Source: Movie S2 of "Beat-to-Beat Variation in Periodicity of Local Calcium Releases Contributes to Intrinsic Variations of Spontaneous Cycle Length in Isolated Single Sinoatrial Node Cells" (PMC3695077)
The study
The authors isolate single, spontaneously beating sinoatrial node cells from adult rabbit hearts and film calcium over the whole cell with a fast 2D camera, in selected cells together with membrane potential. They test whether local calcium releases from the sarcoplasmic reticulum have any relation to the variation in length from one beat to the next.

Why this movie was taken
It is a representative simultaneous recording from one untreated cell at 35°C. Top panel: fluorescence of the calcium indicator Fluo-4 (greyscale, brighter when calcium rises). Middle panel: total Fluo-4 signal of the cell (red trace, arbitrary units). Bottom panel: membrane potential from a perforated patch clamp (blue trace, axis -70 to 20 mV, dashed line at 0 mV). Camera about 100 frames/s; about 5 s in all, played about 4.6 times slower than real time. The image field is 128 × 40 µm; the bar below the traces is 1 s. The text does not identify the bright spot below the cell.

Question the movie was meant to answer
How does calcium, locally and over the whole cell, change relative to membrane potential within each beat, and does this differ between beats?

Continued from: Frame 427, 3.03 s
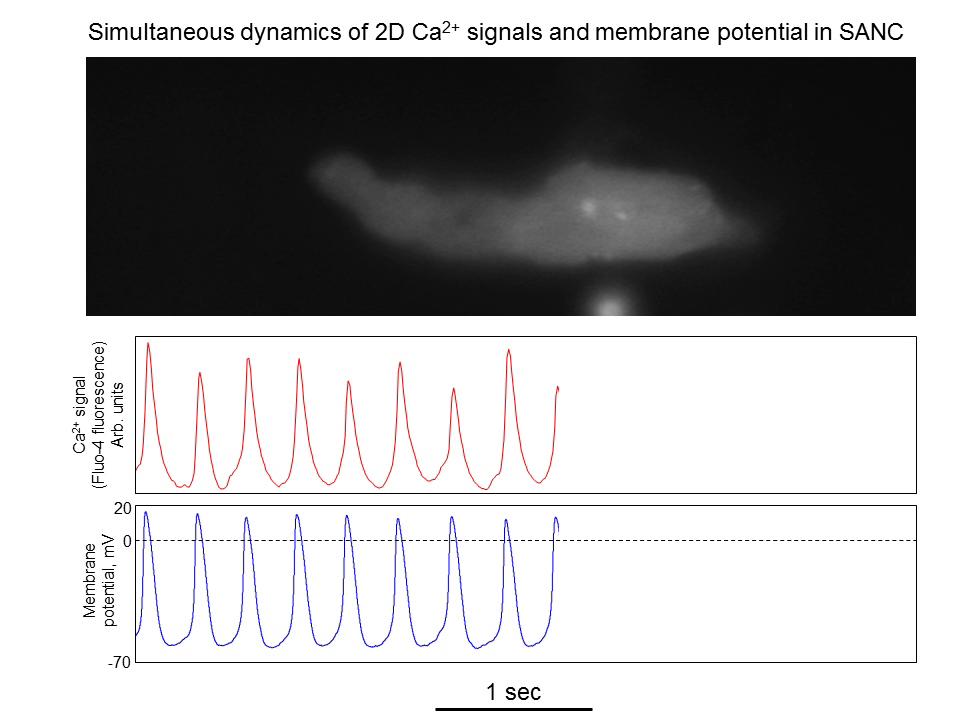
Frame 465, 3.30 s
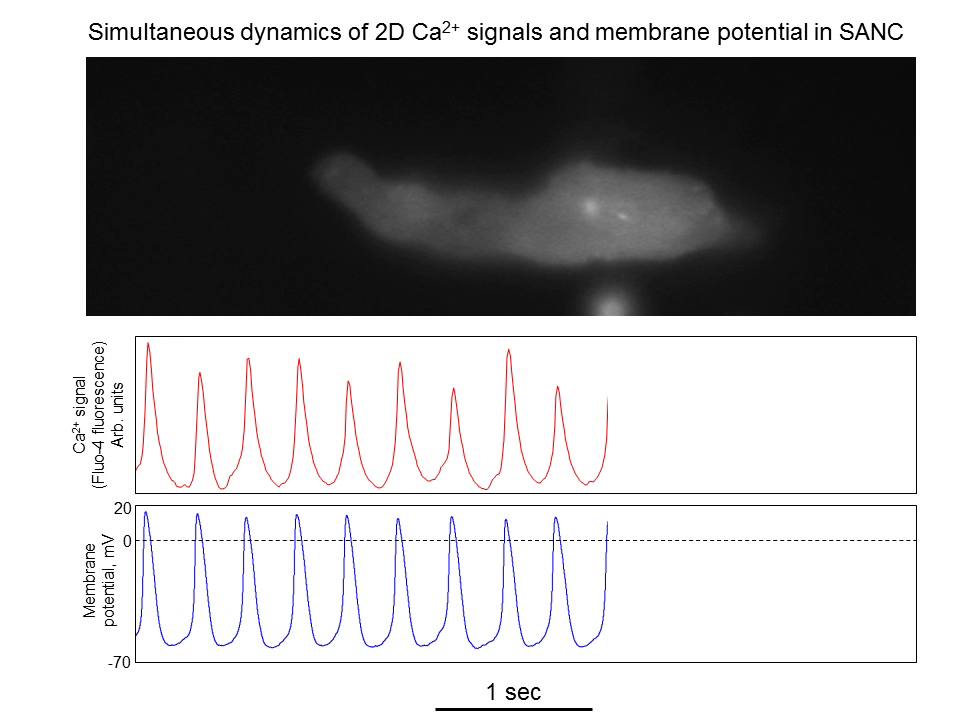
The pacemaker cell clears its small ninth transient, drifts through diastole and fires a tenth upstroke after about 0.34 s, so beat length changes little although the transient before it was small. Calcium falls for almost 0.2 s, probably through SERCA and the exchanger, then pauses with a small wiggle. The wiggle coincides with a brief local release of about 25 µm² beside the shoulder, some 0.14 s before the voltage peak, when the membrane is still near -60 mV; it fades within about 30 ms without starting a beat. Further releases then appear at the far end and lower edge of the thicker part, the largest about 50 µm² and a quarter above rest, as whole-cell calcium and voltage climb together.

By the end of the interval the membrane is above +10 mV and calcium has reached nearly nine tenths of the ninth transient's height while still climbing steeply. A larger tenth beat would continue the alternation, but it has not peaked.

The thicker part and a patch toward the tapering end look brightest, but the stretch between them rises by a similar fraction of its own resting level. Its dimness therefore says more about thickness, focus or dye than about weaker release.

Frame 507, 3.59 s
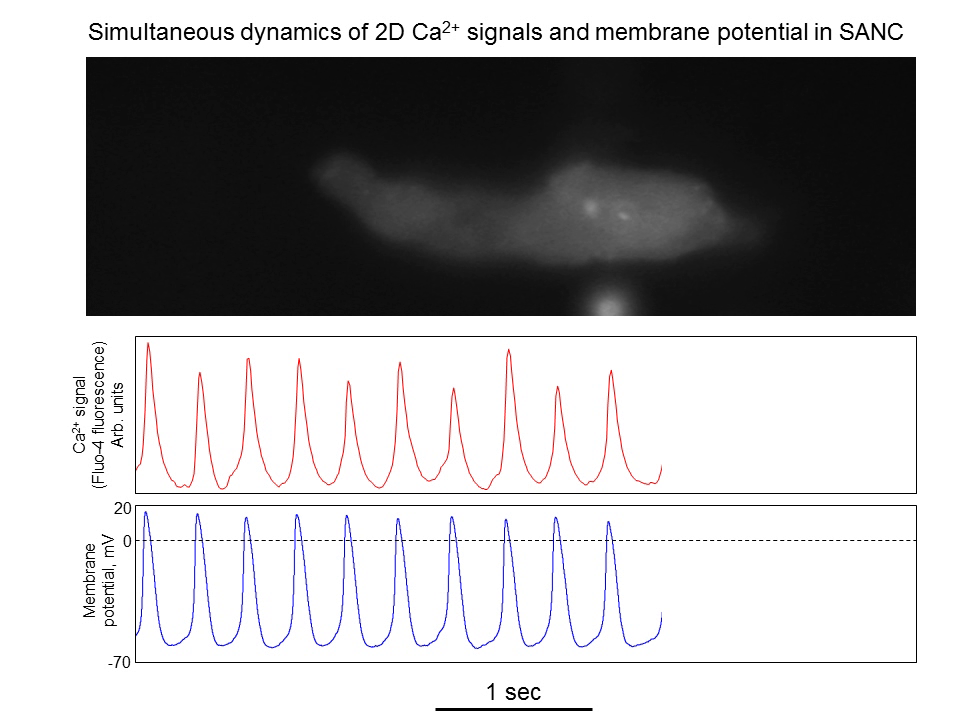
The pacemaker cell finishes a tenth transient larger than the ninth, so the large-small alternation continues, though this peak falls short of the eighth. Its voltage peak is the lowest so far, about +11 mV, so stronger depolarization does not explain the larger release; a fuller store or more recovered ryanodine receptors might.

The next cycle is running long. Already about 0.34 s after the tenth voltage peak, the membrane is only near -40 mV, so this cycle should exceed all the earlier ones. Calcium falls for nearly 0.2 s and then stays almost flat while the membrane drifts up from about -61 mV, turning up clearly only in the last several tens of milliseconds. The first clear local release is also the latest so far, about 0.29 s after the voltage peak, in the patch toward the tapering end; the shoulder of the thicker part follows some 20 ms later, nearly a third above rest.

Late release with a long cycle fits weaker exchanger current slowing depolarization. However, slow drift could equally delay calcium entry and release, and the sixth cycle was long despite an early rise.

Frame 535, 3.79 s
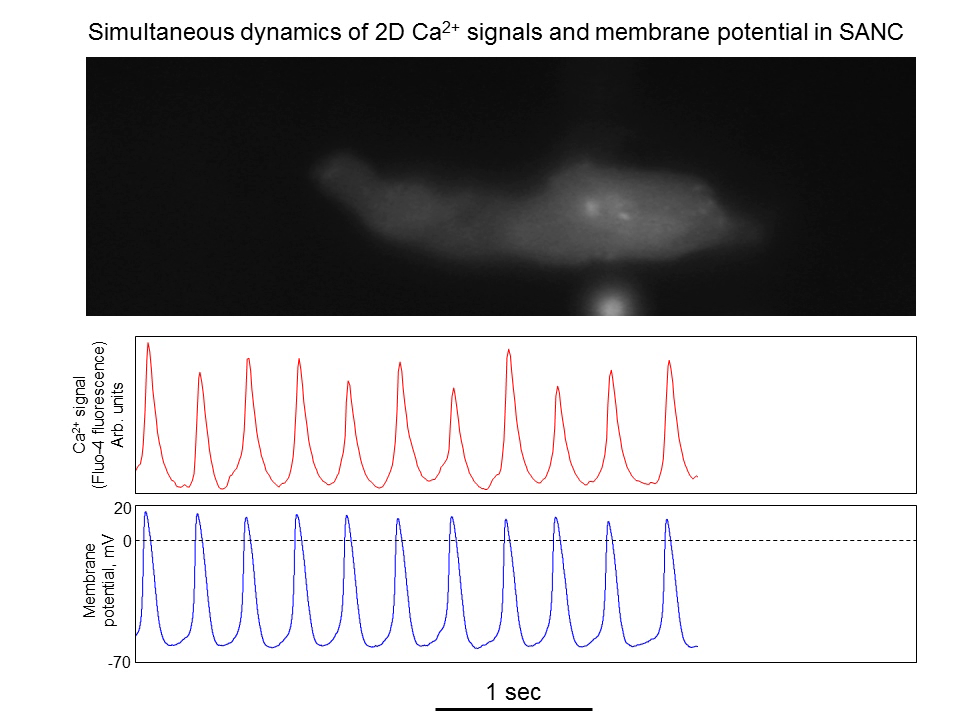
The pacemaker cell fires its eleventh beat after about 0.37 s, confirming the longest cycle so far, and the large-small alternation breaks. The eleventh transient is taller than the tenth, although alternation predicted a smaller one, and the voltage peaks differ by only a millivolt or two. The longer diastole may have given SERCA more time to refill the store and ryanodine receptors more time to recover; neither is measured. The earlier long sixth cycle was followed by a small transient, but an early calcium rise came before it, which could have spent some of the store.

The thicker part brightens broadly with the upstroke, then dims as calcium is cleared. Calcium stops falling after only about 0.15 s, at a higher level than in most diastoles, and makes a slight upturn while the membrane is barely leaving about -61 mV. Early store release is possible, but the upturn is hardly larger than earlier wiggles, and no discrete release site appears. Whether this next cycle shortens remains open.

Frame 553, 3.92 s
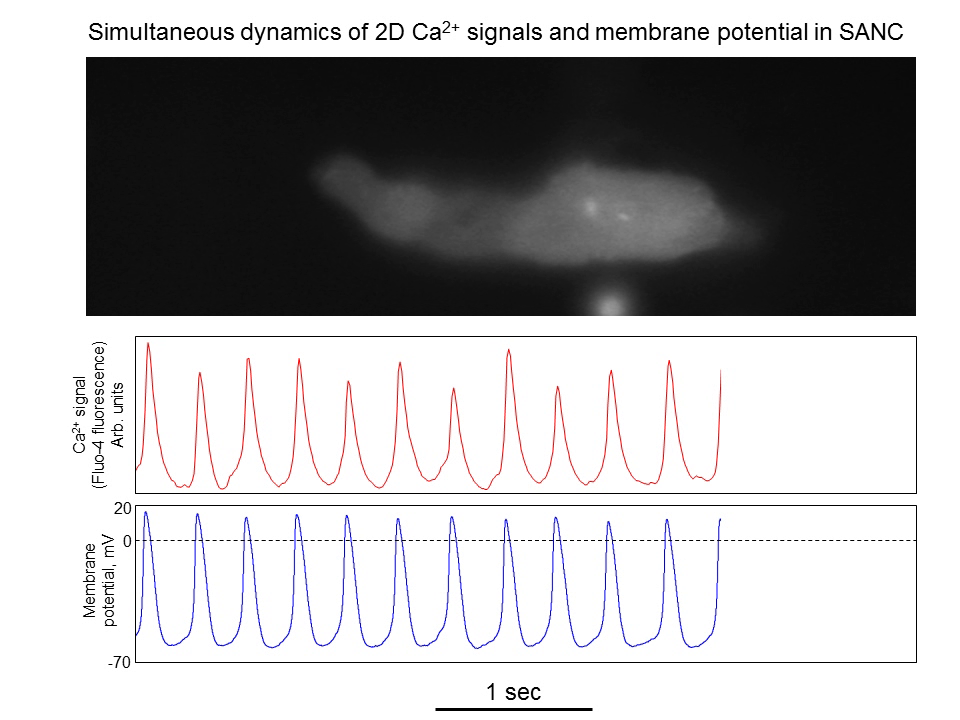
The pacemaker cell fires its twelfth beat after about 0.34–0.35 s, back near its usual pace after the 0.37 s cycle. The early calcium upturn does not grow: calcium stays almost flat, slightly above most earlier minima, while the membrane drifts up from about -61 mV, and it turns up clearly only in the last few tens of milliseconds. The early upturn was therefore probably a wiggle or a brief release that died out. About 65 ms before the voltage peak the shoulder of the thicker part releases locally, over some 25 µm² and a quarter above rest; release then spreads along the cell's edges into the upstroke. Raised diastolic calcium could have supported exchanger current, but the previous cycle was also flat in calcium and ran longer, so the time of the whole-cell calcium rise alone does not predict beat length.

Voltage has peaked near +13 mV while calcium, already at about the tenth transient's height, still climbs. The thicker part and the patch toward the tapering end look brighter than the stretch between, as in the tenth beat, but that stretch rises by a similar fraction of its resting level, so weaker release there is not shown.

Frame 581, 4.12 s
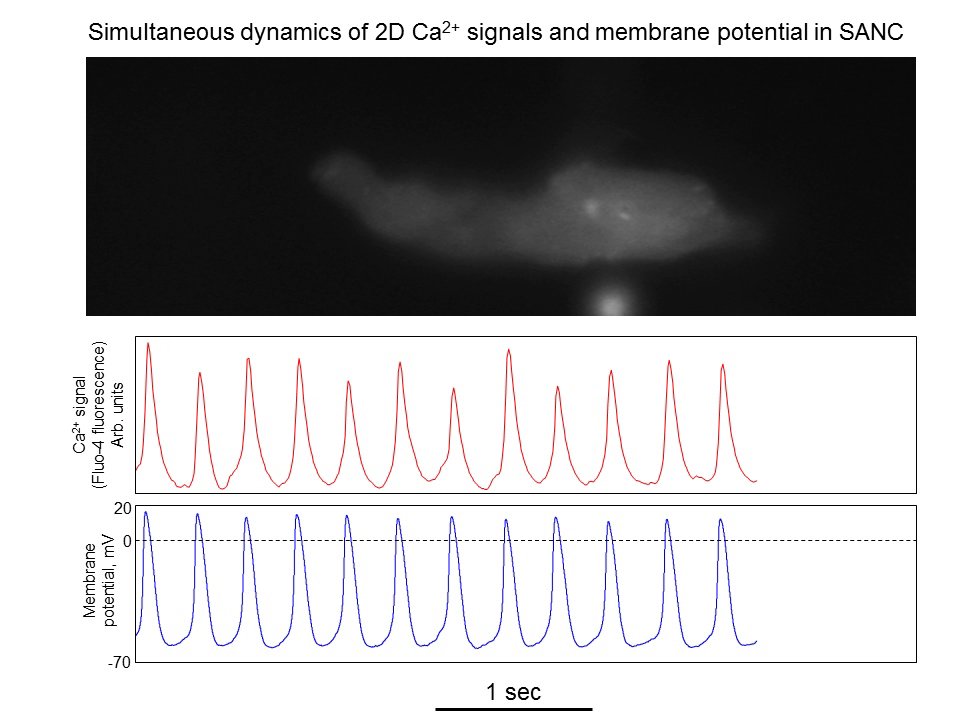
The pacemaker cell finishes a twelfth transient only slightly smaller than the eleventh and taller than the tenth, with almost the same voltage peak, so the large-small alternation has not resumed. Release may now be better matched to store refilling and ryanodine receptor recovery, but neither is measured.

The membrane repolarizes to about -61 mV in roughly 0.15 s, and calcium falls for nearly 0.2 s, as SERCA and the exchanger probably clear it. The membrane is already drifting upward when calcium bottoms out, so early depolarization again precedes any clear net calcium rise.

By the time the membrane reaches about -58 mV, local release has begun. Fluo-4 rises by about a fifth at the shoulder of the thicker part and at its lower edge, in patches of some 15–20 µm², only about 0.23 s after the voltage peak. These small events are enough to explain the slight whole-cell upturn, while the rest of the cell stays at rest. They come earlier than in the two previous cycles, so a shorter cycle might be expected if early release alone set the pace.

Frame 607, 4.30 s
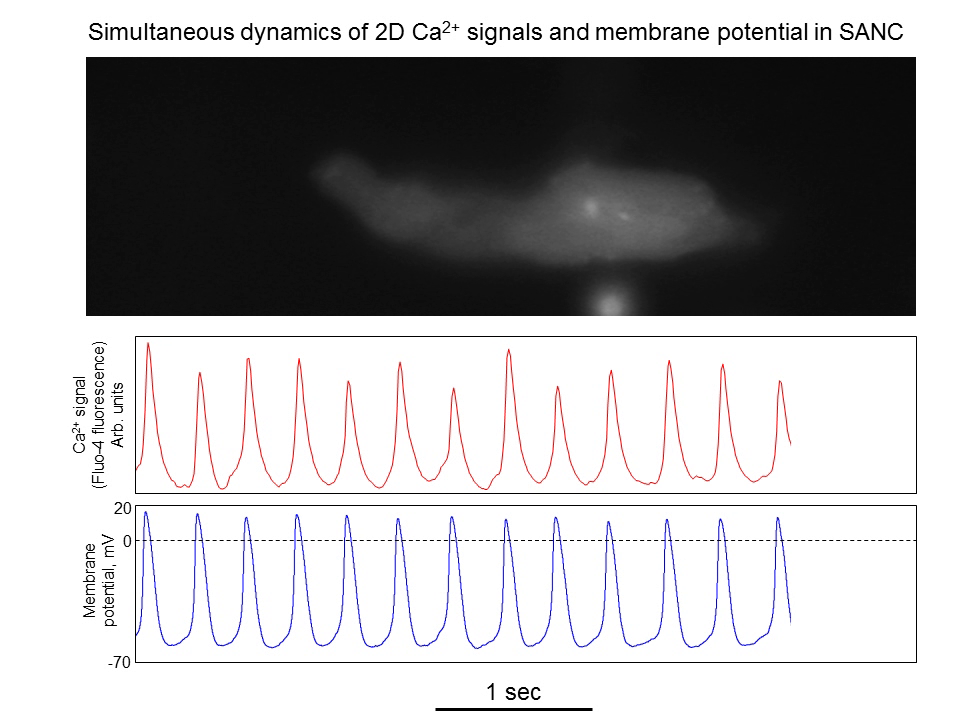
The pacemaker cell fires its thirteenth beat after about 0.36–0.37 s, nearly matching its longest cycle, although calcium climbed through much of late diastole. The slight upturn keeps growing into a gentle slope lasting about 0.1 s before the steep upstroke, while the membrane drifts slowly from about -58 mV. Successive local releases feed it: after the shoulder, the stretch between the thicker part and the tapering end lights up over about 65 µm², a third above rest, as it did before the seventh beat. As in the sixth cycle, early and sizeable release accompanies a long beat. Either its exchanger current was too weak to hasten threshold, or slow depolarization simply gave release more time.

The thirteenth transient is smaller than the previous three, although voltage peaks no lower. This weakens my idea that longer diastole enlarges release through refilling and recovery; diastolic release may have spent some of the store or left ryanodine receptors refractory.

The whole cell then brightens during the upstroke and dims as the membrane repolarizes to about -47 mV and calcium falls more than halfway.

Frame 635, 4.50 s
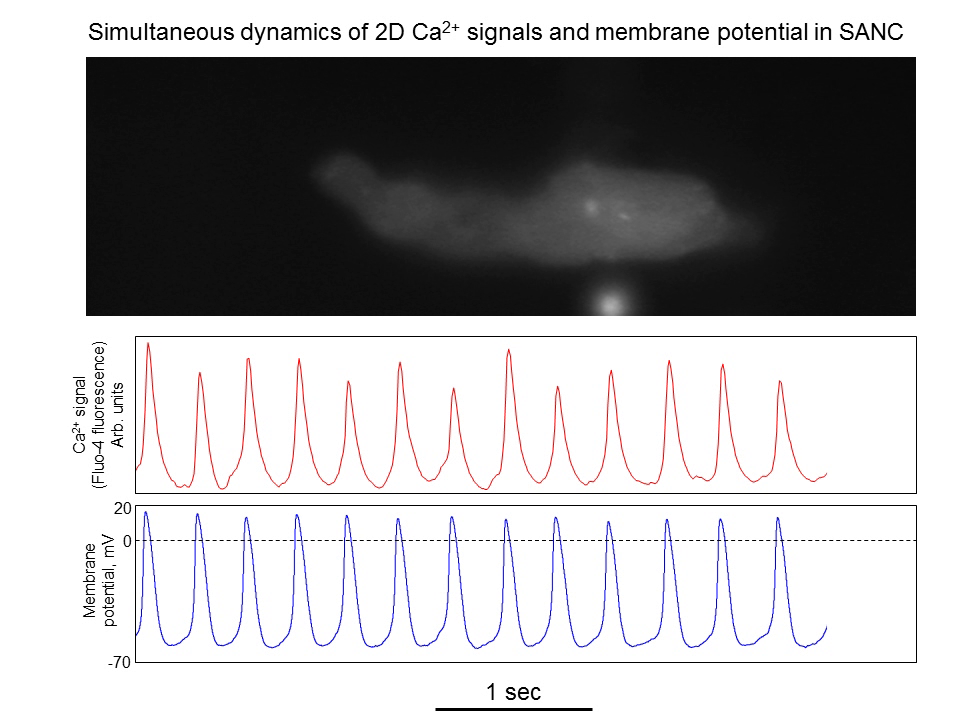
The pacemaker cell clears its thirteenth transient and reaches the end of diastole, with no fourteenth upstroke yet. The membrane repolarizes to about -61 mV, and calcium falls for nearly 0.2 s, as SERCA and the exchanger probably remove it; the thicker part and the patch toward the tapering end dim together. The fall lasts about as long as after larger transients, again suggesting that its duration depends little on the amount released.

Calcium then turns up over several tens of milliseconds, by about an eighth of the transient, while the membrane climbs from about -58 to -49 mV and steepens. Local release contributes, but in smaller pieces than last time: a small rise at the tip, then one of about 20 µm² in the stretch beside the thicker part, and weak rises along the thicker part's edges. Release and voltage grow together, so neither can be called the cause: exchanger current from diastolic release could speed the climb, and calcium channels opening at these voltages could raise calcium.

About 0.32 s after the last voltage peak, the cell seems close to threshold, probably heading for a shorter cycle than the last, although its calcium rise began no earlier. The fixed points persist.

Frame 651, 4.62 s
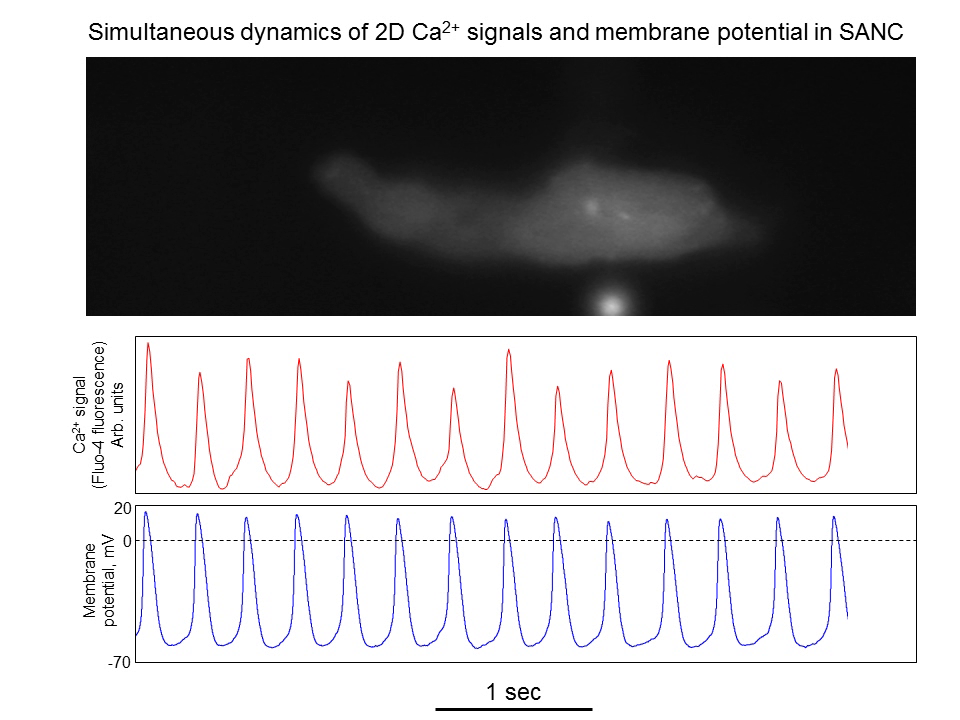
The pacemaker cell fires its fourteenth beat after about 0.36 s, so the shorter cycle I expected did not materialise: it equals the last within the sampling limit. Clear release and the whole-cell calcium upturn came later in this diastole than in the previous one, yet the two cycles are almost equally long, which again argues against their timing setting beat length by itself.

The fourteenth transient is clearly taller than the thirteenth, close to the tenth, while voltage again peaks near +14 mV. Less diastolic release beforehand may have left a fuller store or more ryanodine receptors ready to open; neither is measured.

Calcium peaks some 10–20 ms after voltage. During the foot of the upstroke the rise over resting level is strongest near the cell's edges, probably because release begins under the membrane, and the core catches up within a frame or two. The thicker part and the patch toward the tapering end then rise together within the camera's timing, with no wave between them. All fade as the membrane repolarizes to about -46 mV and calcium falls by roughly two thirds.

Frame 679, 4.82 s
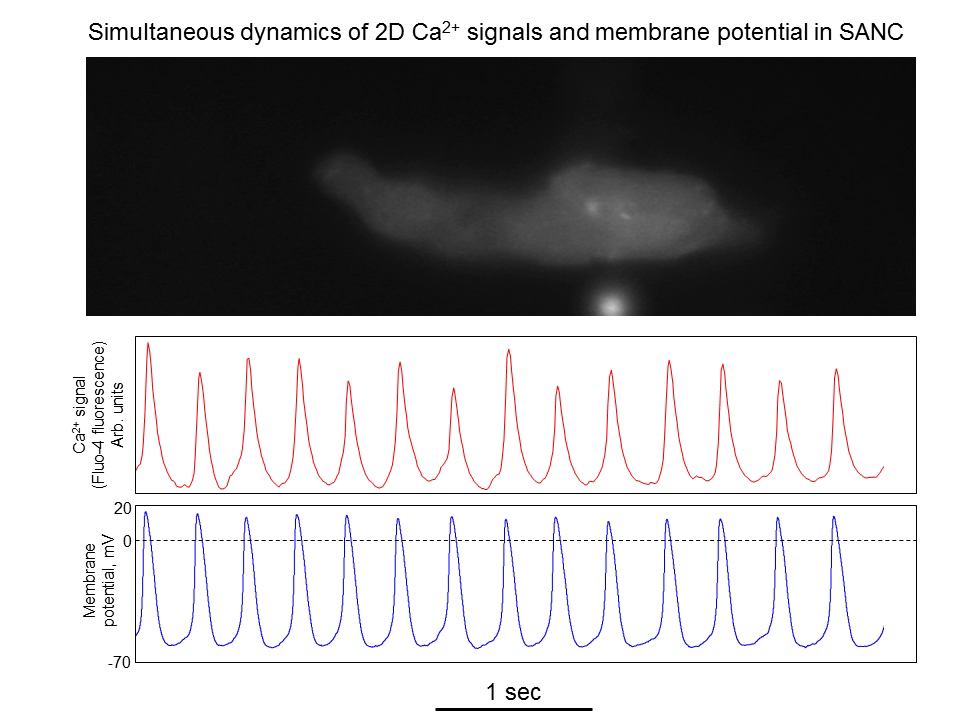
The pacemaker cell clears its fourteenth transient and is again approaching threshold, with no fifteenth upstroke yet. Calcium falls for nearly 0.2 s after its peak, probably through SERCA and the exchanger, and the thicker part and the patch toward the tapering end dim together.

Whole-cell calcium then stays nearly flat for several tens of milliseconds while the membrane begins drifting up from about -61 mV, so early depolarization again needs no net whole-cell calcium rise. Late in this flat phase, small local releases begin: one of about 17 µm² in the patch toward the tapering end some 0.27 s after the voltage peak, then one at the shoulder of the thicker part, each about a quarter above rest. In the last few tens of milliseconds calcium turns up, by about a tenth of the transient, as the membrane steepens to about -49 mV. Exchanger current and opening calcium channels could each drive the other here.

About 0.32 s after the last voltage peak, the cell stands almost where it did at this stage of the previous cycle. The total Fluo-4 signal sits slightly above its early minima, but the cell's own resting brightness has not risen, and the spot outside it has brightened; diastolic calcium is therefore probably not building up.

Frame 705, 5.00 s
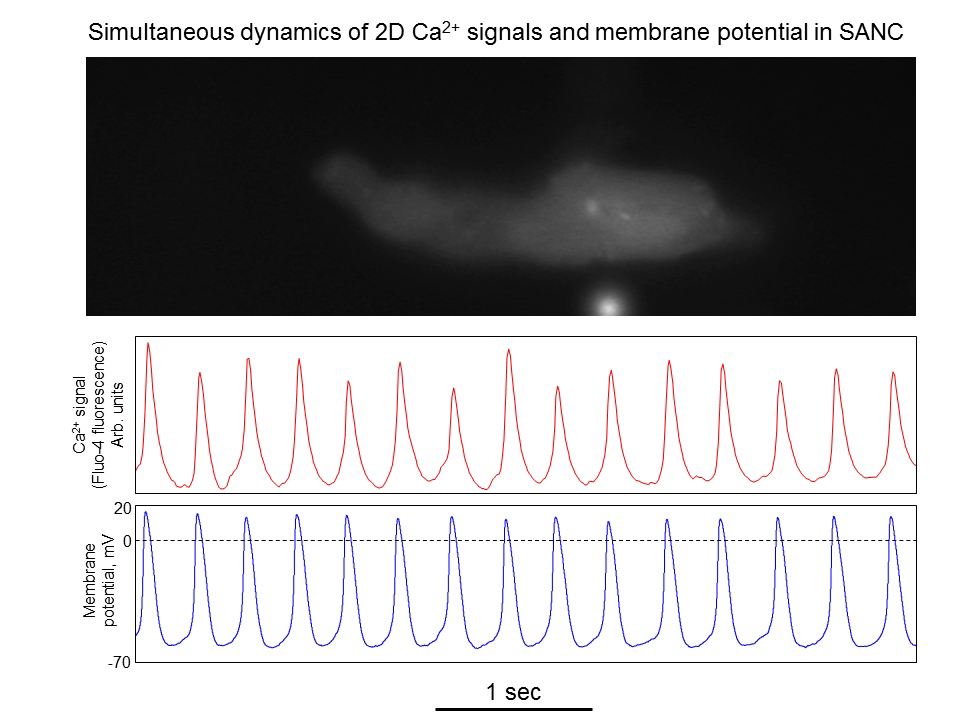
The pacemaker cell fires its fifteenth and last recorded beat after about 0.36–0.37 s, almost the same interval as the previous two, so its slightly slower late rhythm has settled for now. The small, late calcium upturn again leads into the upstroke. The transient is only slightly smaller than the fourteenth, with a similar voltage peak, so release now seems steadier than during the large-small alternation. The thicker part brightens broadly, then fades; the membrane reaches about -61 mV while calcium is still falling, because SERCA and the exchanger probably clear it more slowly than the membrane repolarizes.

Across the recording, each transient follows the voltage upstroke closely, while diastolic calcium rises vary in time and slope. Each of the fourteen complete diastoles contains at least one local release, often at the shoulder of the thicker part, and these vary in place, size and onset, from about 0.20 to 0.29 s after the last voltage peak. The second cycle, among the shortest, had an early release and the longest a late one, but some long cycles also had early ones, so the timing of release shows only a weak tendency to follow beat length here. The two fixed points persist and are not among these events.

